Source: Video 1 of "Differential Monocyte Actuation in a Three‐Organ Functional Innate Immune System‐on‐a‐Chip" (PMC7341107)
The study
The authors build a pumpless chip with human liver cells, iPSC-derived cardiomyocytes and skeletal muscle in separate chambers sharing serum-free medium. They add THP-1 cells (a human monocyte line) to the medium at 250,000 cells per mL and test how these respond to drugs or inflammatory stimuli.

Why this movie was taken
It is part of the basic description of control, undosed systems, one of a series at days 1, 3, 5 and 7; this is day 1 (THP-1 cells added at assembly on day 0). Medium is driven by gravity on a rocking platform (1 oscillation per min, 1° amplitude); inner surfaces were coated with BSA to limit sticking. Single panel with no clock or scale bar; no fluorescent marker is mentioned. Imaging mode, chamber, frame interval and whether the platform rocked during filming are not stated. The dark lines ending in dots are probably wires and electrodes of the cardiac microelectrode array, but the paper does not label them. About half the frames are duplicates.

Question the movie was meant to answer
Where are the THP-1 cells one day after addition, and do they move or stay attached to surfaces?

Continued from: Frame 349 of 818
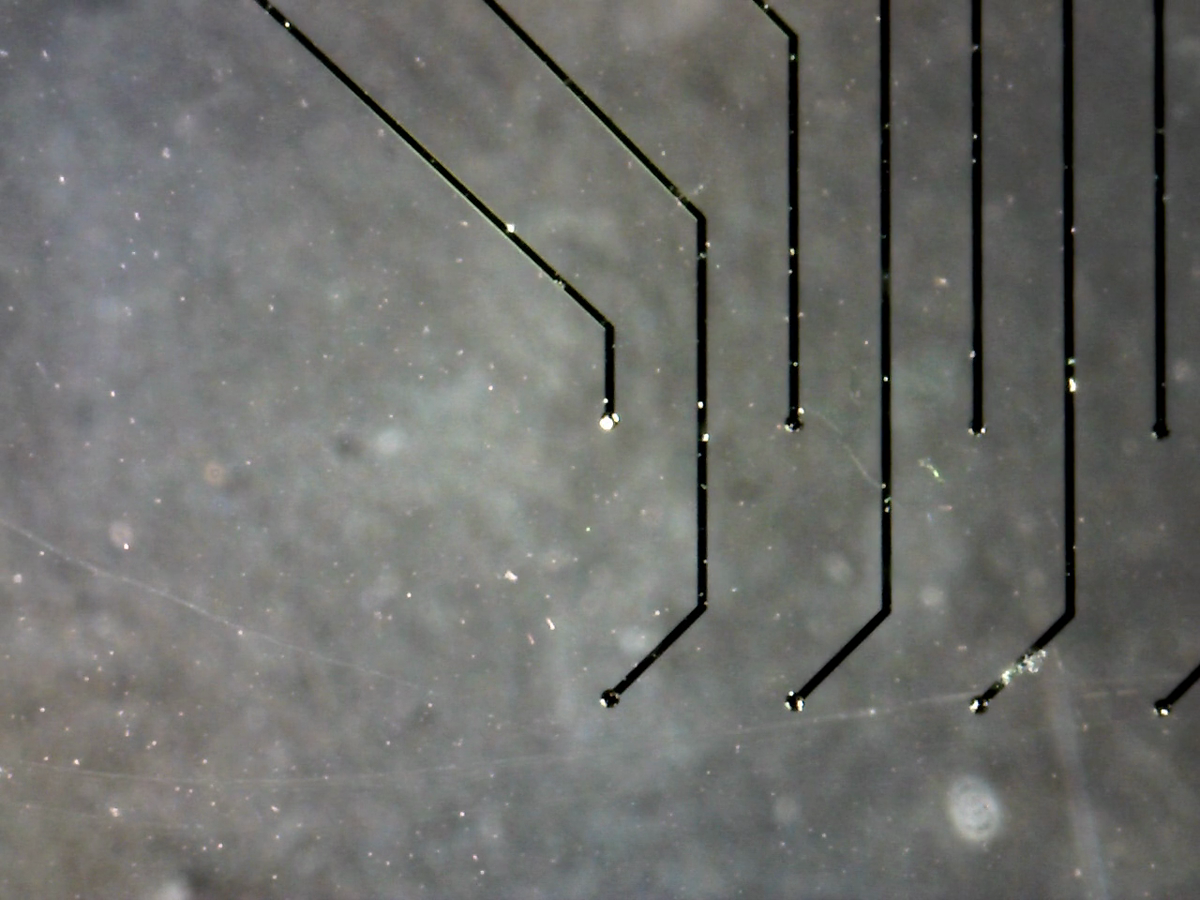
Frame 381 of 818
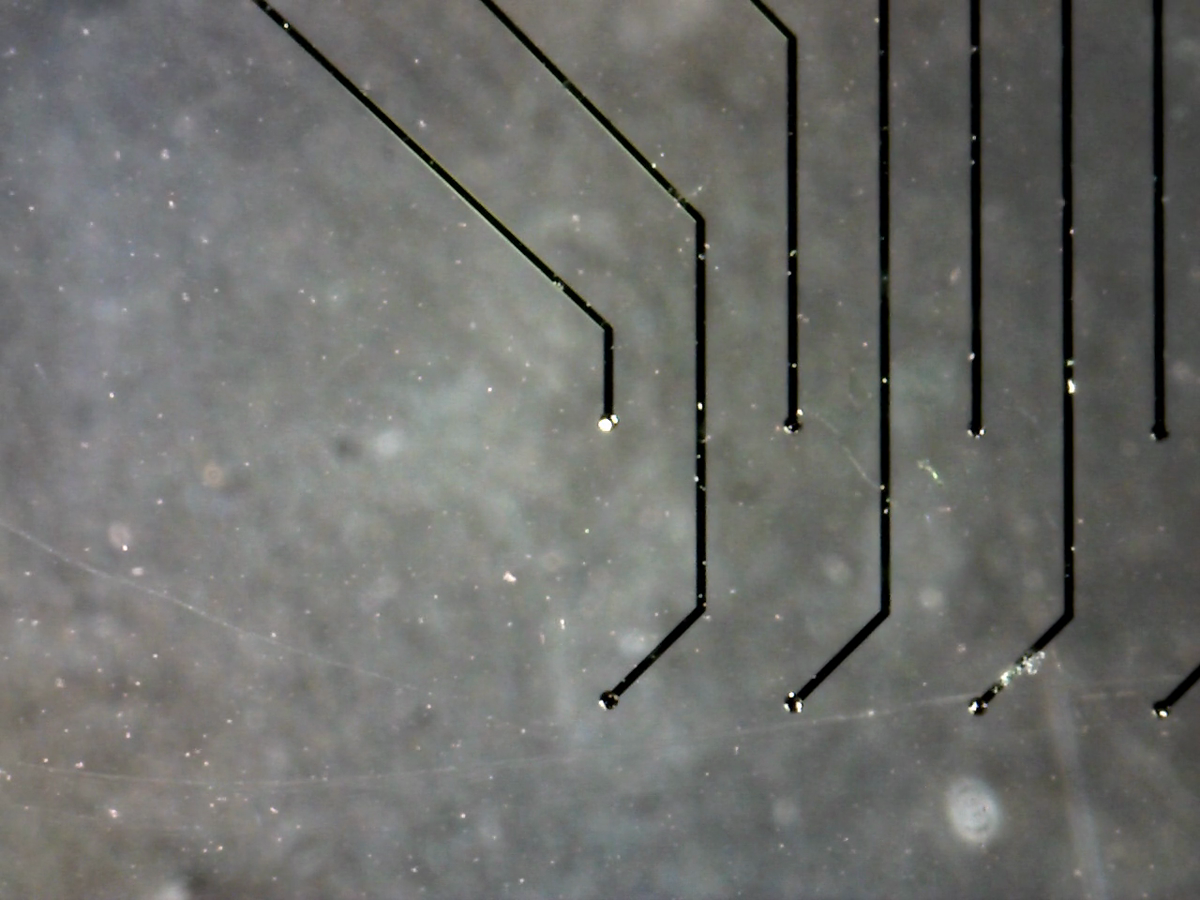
The medium now flows inward, from open floor toward and across the electrodes, and restarts what the slack period had parked. Nearly every moving particle shares the heading and accelerates. The compact one, possibly a THP-1 cell or small cluster, slips off the edge of the long diagonal wire and returns the way it came, creeping first and then taking longer steps. It dims over the floor as expected and shows no spreading. The elongated one hardly shifts for most of the interval and is gone by the current frame. Neither was firmly attached.

The reversal also shows that some bodies are attached. The one between two wires lengthens, turns over near frame 373 and again points across the wires. At about the same time the bright member of a pair on the second diagonal wire swings off the metal to lie as a faint streak on the floor beside it. Both stay at their sites but now point downstream in the new direction, as bodies held at one point would. The pair's member was therefore not lost; the bright spot farther along that wire is a passing particle. The bright floor particle and wire-bound clump remain fixed.

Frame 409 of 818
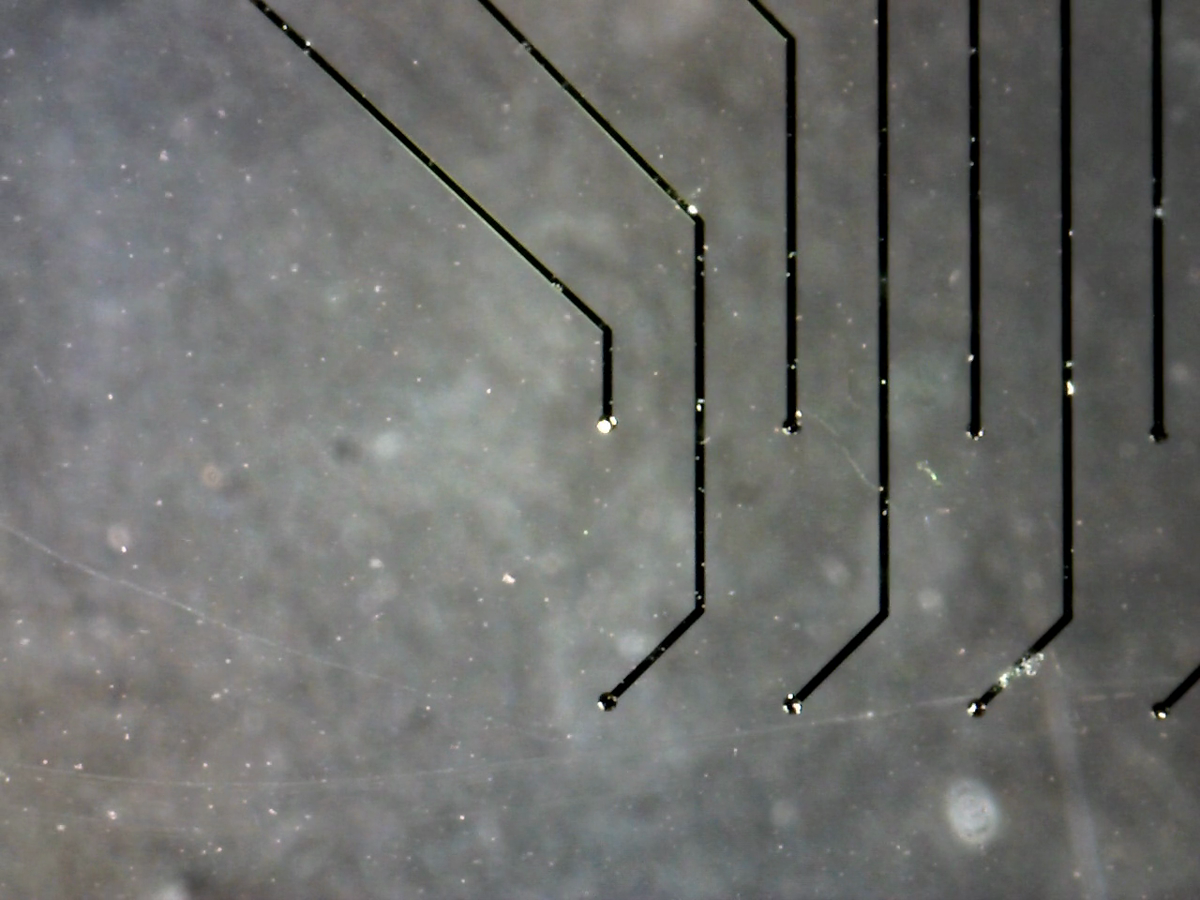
The inward current strengthens and carries the suspended fraction back across the electrodes. Nearly all moving particles share the heading, and the typical one is more than twice as fast as in the last interval, so the return path I suggested for the compact particle was the course of the whole pool, even though that particle can no longer be identified with confidence. These passengers are probably single THP-1 cells or small clusters, though debris remains possible.

Bright particles show up briefly on several wires and most are gone by the next sample, so none of these contacts amounts to capture. The largest arrival is a compact particle at the bend of the second diagonal wire, visible only at the end. Whether it is passing, parked or stuck cannot yet be judged.

Farther down that wire the fixed member of the former pair looks double in the current frame, but the extra spot is a particle crossing beside it. The swung member still lies as a faint streak on the floor and keeps pointing downstream, which supports an anchored body. The bright floor particle and wire-bound clump still hold, and no particle visibly spreads.

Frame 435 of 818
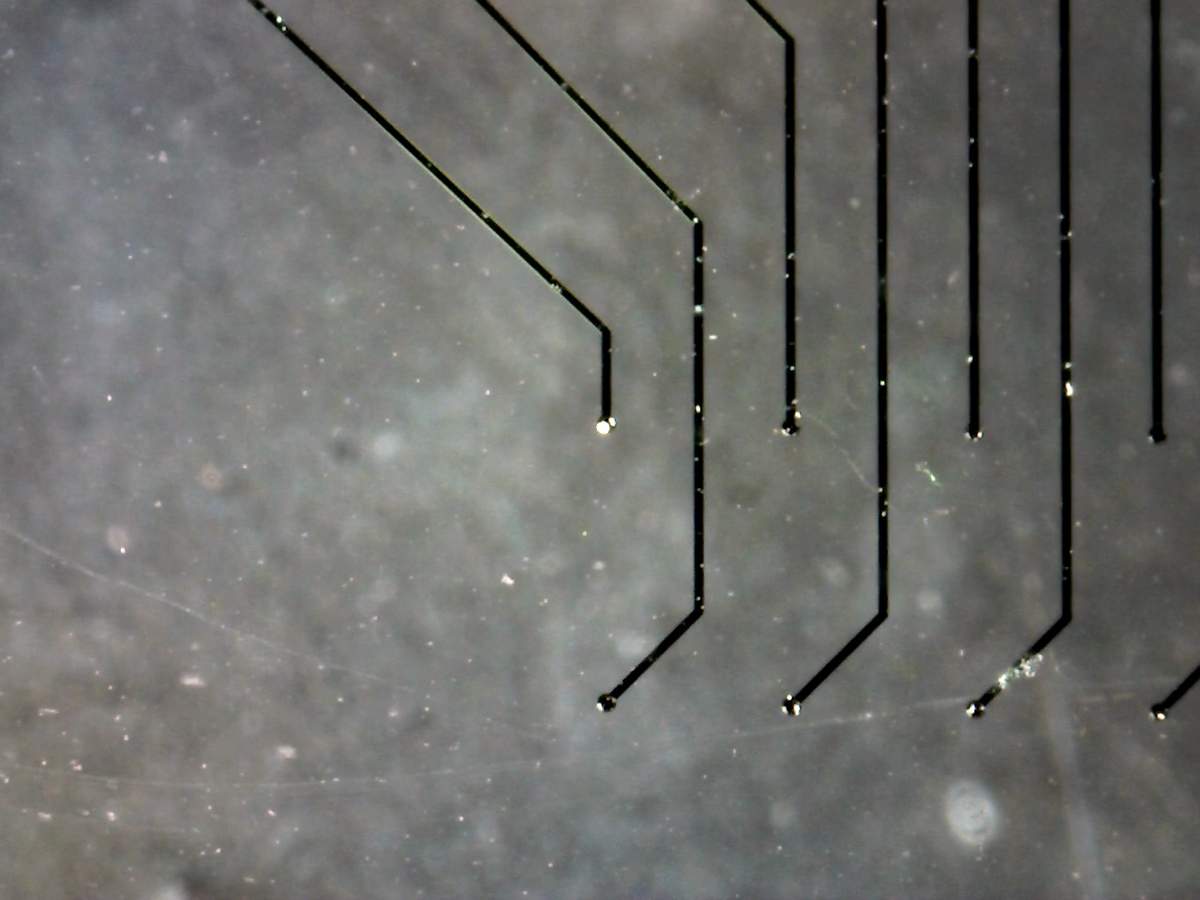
The medium runs strongly inward, and every moving particle that can be followed now drifts from the open floor toward or across the electrodes. Two pale, elongated particles that enter late on the open floor belong to this stream and advance in parallel toward the wires. The earlier aggregates left the other way. A field-wide shared heading, opposite to that before the halt near frame 338, supports oscillating medium flow over crawling. The elongation of these two lies along their path, so motion blur is likelier than spreading. They may be THP-1 clusters or debris.

The arrival at the bend of the second diagonal wire is gone by the next sample, so it was passing. Particles that crowd the shortest wire also clear soon afterward. Lower on the second diagonal wire, the spot that had looked double is single again, as expected once the particle crossing beside it has gone, while the anchored streak on the adjoining floor keeps its new orientation.

The bright floor particle and wire-bound clump stay fixed against this faster flow, whether adherent or merely settled.

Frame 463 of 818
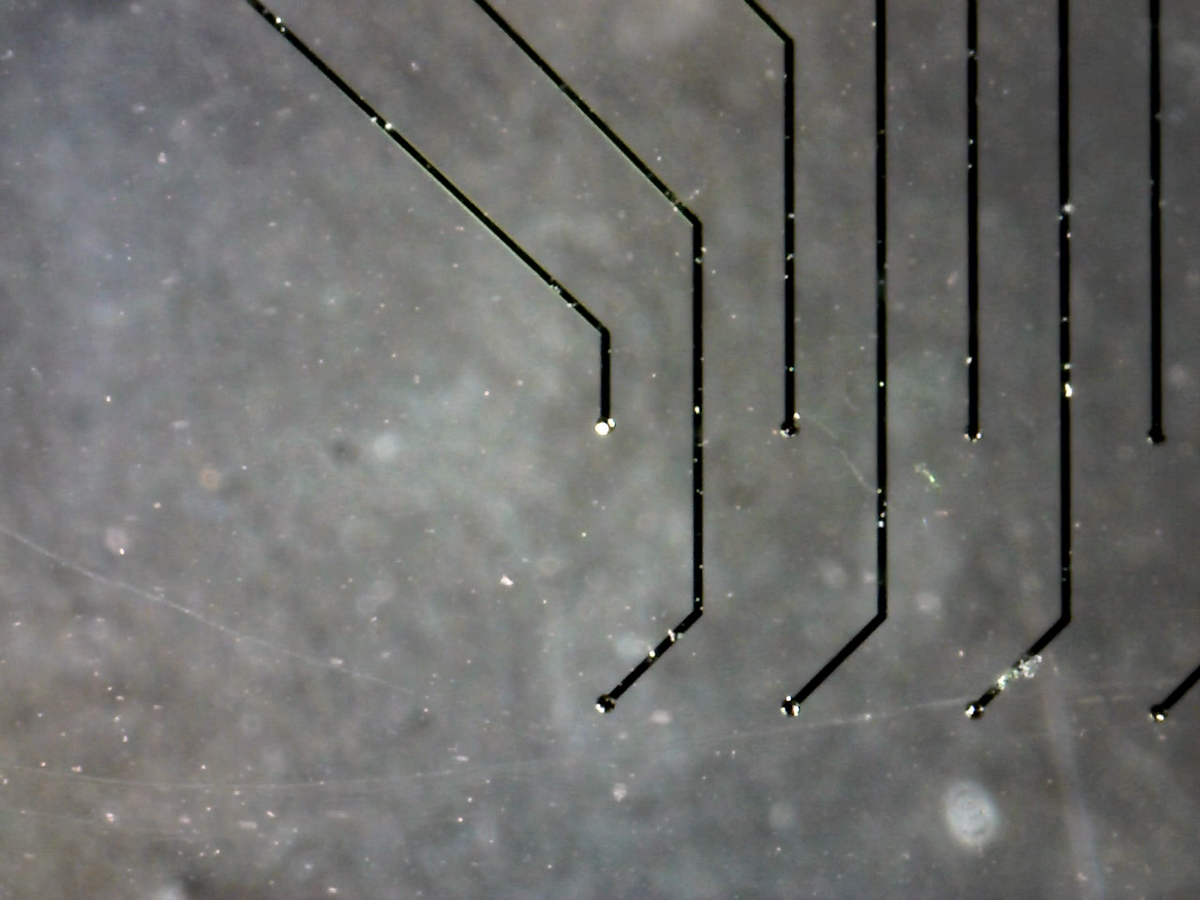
The inward current reaches its peak, carrying all followed suspended material from the open floor toward and across the electrodes, about as fast as the outward current had run. Pale particles, possibly small THP-1 clusters or debris, appear on the open floor progressively nearer the wires, and one passes over the tip of the first lower electrode and continues.

Not everything keeps pace. Late in the interval two short rods come up to the angled wire leading to that electrode, and in the current frame they lie bright against its metal. They move much more slowly than the stream around them, as bodies sliding or rolling close to the floor would. Their rod shape fits debris better than round THP-1 cells.

Elsewhere the contacts remain brief. A bright particle on the long bent wire is gone within two samples, and one on the neighbouring wire clears soon after it appears. The first diagonal wire also gains new arrivals at the end.

The bright floor particle and wire-bound clump hold through this strongest inward flow, with no visible spreading, so mobile and stationary fractions still coexist.

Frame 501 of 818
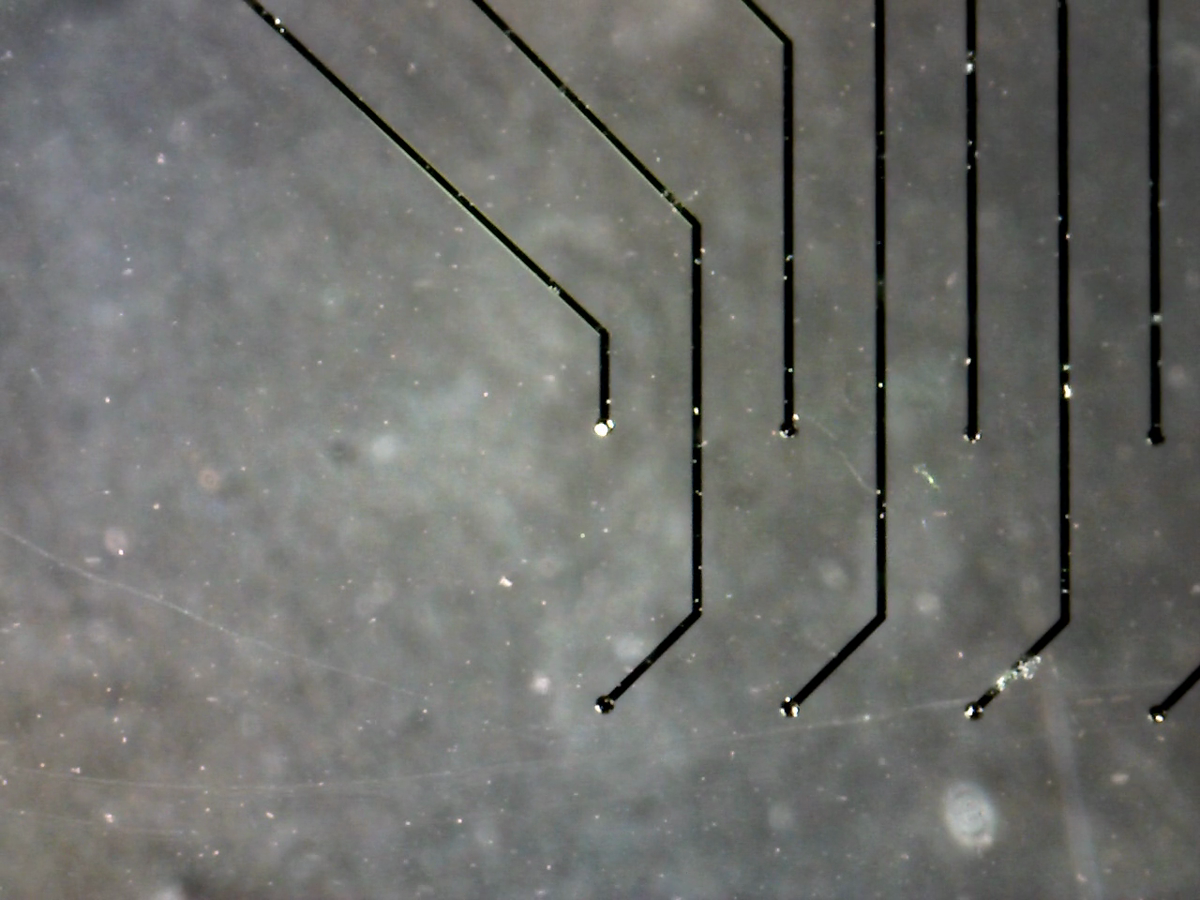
The medium carries material inward past the electrodes, and different bodies feel it very differently. Pale, soft-edged particles, possibly THP-1 clusters or debris, cross the floor below the electrodes in long steps. Meanwhile the two rods crossing the angled wire advance at roughly a third of the typical speed of the stream. Slower fluid near the floor, or rubbing against it, could explain this.

Neither rod is captured. Both slide off the wire in turn and fade against the clear floor beyond it, still creeping the same way, so they lose brightness because they lose the dark background. They also change their angle as they go, which fits passive bodies turning in shear. Other particles lower on the wire are gone by the next sample.

The current has begun to weaken from its peak by the end of the interval. Late on, another pale particle enters the open floor and drifts the same way. The bright floor particle and wire-bound clump remain in place, without visible spreading, so they are still either attached or merely settled.

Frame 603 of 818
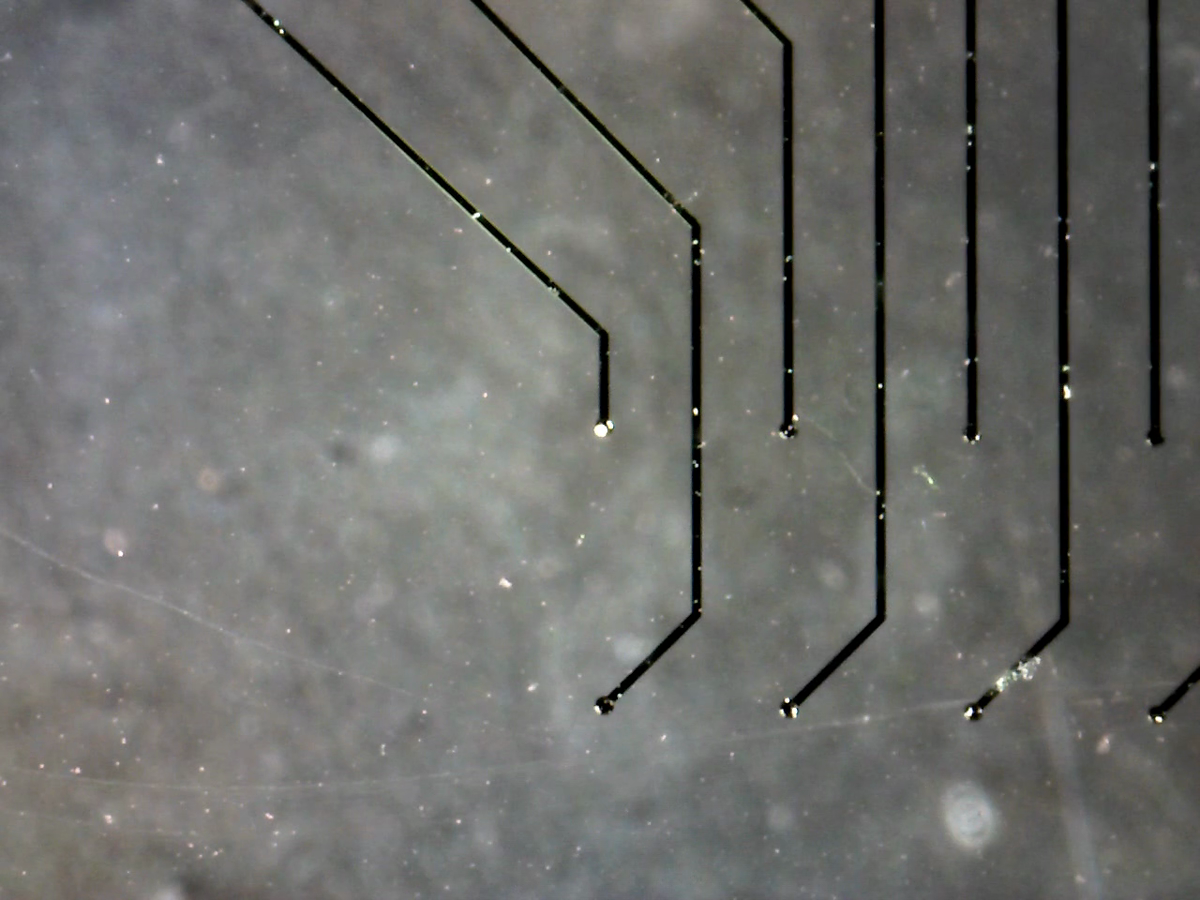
The inward current dies away across the whole field, reaching slack at about the current frame. The pale particle that had just entered the open floor, perhaps a small THP-1 cluster or debris, can be followed across nearly the whole electrode row. It keeps its heading, but its steps shorten continuously, and it ends almost at rest beyond the clump-bearing wire. All other moving particles slow with it, so this is weakening medium rather than one particle sinking or being braked by contact. The two rods also come to rest, on the floor beyond the angled wire they crossed.

This is the third slack period, and it comes almost as long after the second as that came after the first. Such regular turning fits rocking. If a full cycle of about 570 frames is the stated one oscillation per minute, particles drift one way for about half a minute.

The pale particle passes just below the clump-bearing electrode tip while still advancing, so it neither joins the clump nor sticks there. It shows no clear spreading, and its pause is not evidence of attachment. The bright floor particle and wire-bound clump remain in place.

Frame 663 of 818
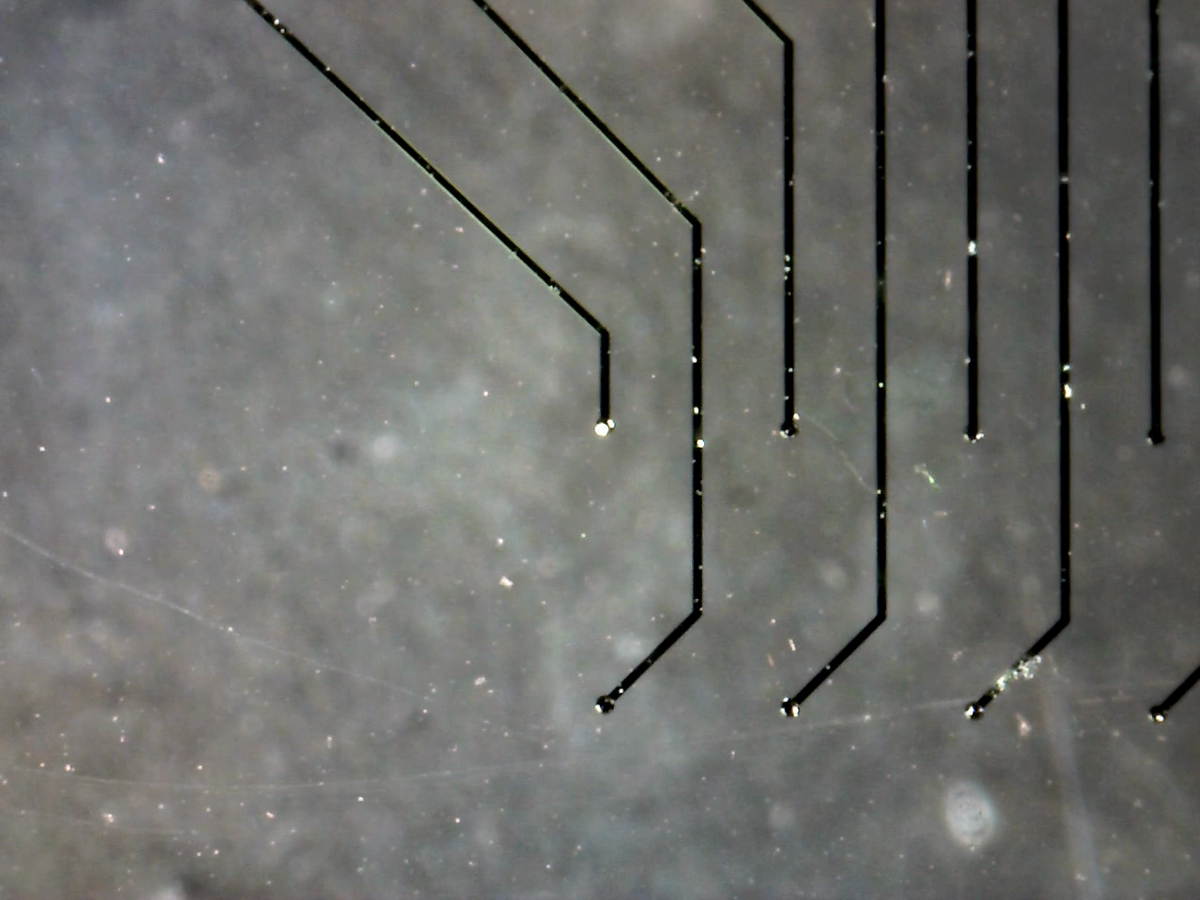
The medium turns outward again near frame 606 and carries the suspended fraction back across the electrodes. The pale particle that had almost stopped beyond the clump-bearing wire, perhaps a THP-1 cluster or debris, creeps back at first, then retraces part of its path and lies just below the clump in the current frame. It was parked, not attached. Another pale particle, farther up the same wire, starts slowly in the same direction. The two rods also begin to return. Nearly all moving particles share the turn, which again fits rocking-driven flow and not crawling.

The same turn picks out bodies that are held. The streak beside the second diagonal wire swings back onto the metal near frame 623, where it shines again as the bright spot on the wire's edge. The pale body between two wires stays at its site but rotates slowly toward the new downstream side. Both had taken these positions in the previous outward flow, so they appear anchored at one point and free to swing. Whether they are cells or debris cannot be told. The bright floor particle and the clump remain fixed, with no clear spreading.

